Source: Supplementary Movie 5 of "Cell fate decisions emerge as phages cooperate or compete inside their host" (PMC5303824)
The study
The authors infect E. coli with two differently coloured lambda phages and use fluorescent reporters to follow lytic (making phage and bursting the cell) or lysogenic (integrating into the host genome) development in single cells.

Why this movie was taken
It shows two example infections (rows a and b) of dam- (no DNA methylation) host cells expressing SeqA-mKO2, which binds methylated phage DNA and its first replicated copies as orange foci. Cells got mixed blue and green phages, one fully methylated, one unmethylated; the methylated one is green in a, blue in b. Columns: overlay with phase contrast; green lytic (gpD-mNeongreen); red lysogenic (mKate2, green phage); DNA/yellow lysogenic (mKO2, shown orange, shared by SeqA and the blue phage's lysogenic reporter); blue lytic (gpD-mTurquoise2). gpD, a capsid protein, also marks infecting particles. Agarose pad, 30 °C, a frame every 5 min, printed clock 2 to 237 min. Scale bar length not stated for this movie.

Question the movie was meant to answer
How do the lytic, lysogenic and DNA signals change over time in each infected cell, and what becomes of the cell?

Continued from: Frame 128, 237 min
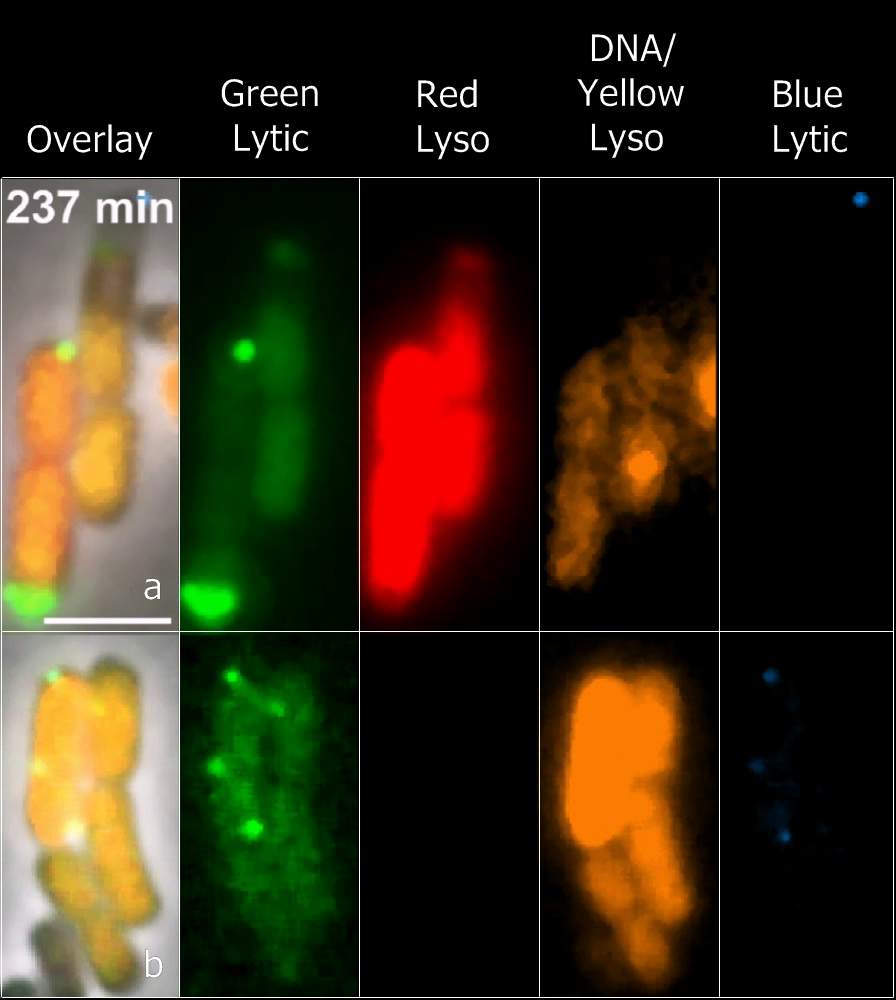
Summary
Two lambda phages share each host. Q switches on late genes such as gpD, whereas CII favours CI repressor and integration; this regulation is known from other work. At 2 min, SeqA foci mark probable methylated phage DNA, with no commitment visible.

In cell a, the methylated phage makes gpD-mNeongreen from about 22 min. gpD fills the cytoplasm and forms foci from 72 min, which fuse into a polar body by 112 min. Total gpD stops rising at about 97 min. mKate2 from this same phage appears at about 117 min and climbs to the end, while diffuse gpD fades, probably through CI repression, dilution and, in one daughter, capture by gpD deposits. The host separates by 182 min, and its daughters are dividing at 237 min. Patchy mKO2 from about 132 to 152 min may be the second phage's lysogenic reporter.

In cell b, mNeongreen stays weak. mKO2 rises from about 67 min, masking SeqA foci, and the cell divides by about 127 min and again later. Neither host lyses.

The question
The movie answers this partly. The fate is clear within its length: both cells grow, divide and stay intact to 237 min. Lytic cells in a companion movie of this reporter system burst by about 160 min. Cell a expresses late genes first (22 to about 97 min), then its lysogenic reporter (117 to 237 min). Cell b follows mainly a lysogenic course (67 to 237 min), probably through its methylated phage.

SeqA foci persist and move without sustained multiplication, but replication goes unmeasured because later copies are unmarked. Sharing mKO2 between SeqA and the phage reporter leaves cell a's second lysogenic response uncertain. Cell b's weak mNeongreen, and the faint mTurquoise2 spots near its gpD deposits from about 82 min, are also ambiguous. Integration is not shown, and two cells cannot reveal how common these outcomes are.

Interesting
First, cell a shows a capsid protein for about 95 min before its lysogenic reporter appears, then survives. gpD stops accumulating about 20 min before mKate2 is visible, so CI may act earlier than its slowly maturing reporter suggests. Late expression may be reversible, or different genome copies may follow different programmes. I am confident of the order of signals, not of the interval between the underlying switches or the mechanism. Single-cell CI and Q reporters, plus an integration assay on descendants, would test this.

Second, cell a's large gpD body stays in one daughter lineage, which has less diffuse gpD and more mKate2. That daughter loses diffuse gpD faster than it grows, whereas dilution alone can explain the loss in its sister. The body could be assembled capsids or an aggregate that drains free gpD. The asymmetry is clear, its cause uncertain. Electron microscopy of the same cells, or a capsid-assembly mutant, would distinguish these.

Third, one bright SeqA focus persists in cell a's lineage and ends in one half of a dividing daughter, while foci shift far between frames. The original strand may be inherited singly and remain unintegrated. I am moderately sure about inheritance, less about integration. Tagging the bacterial attachment site alongside phage DNA would test it.

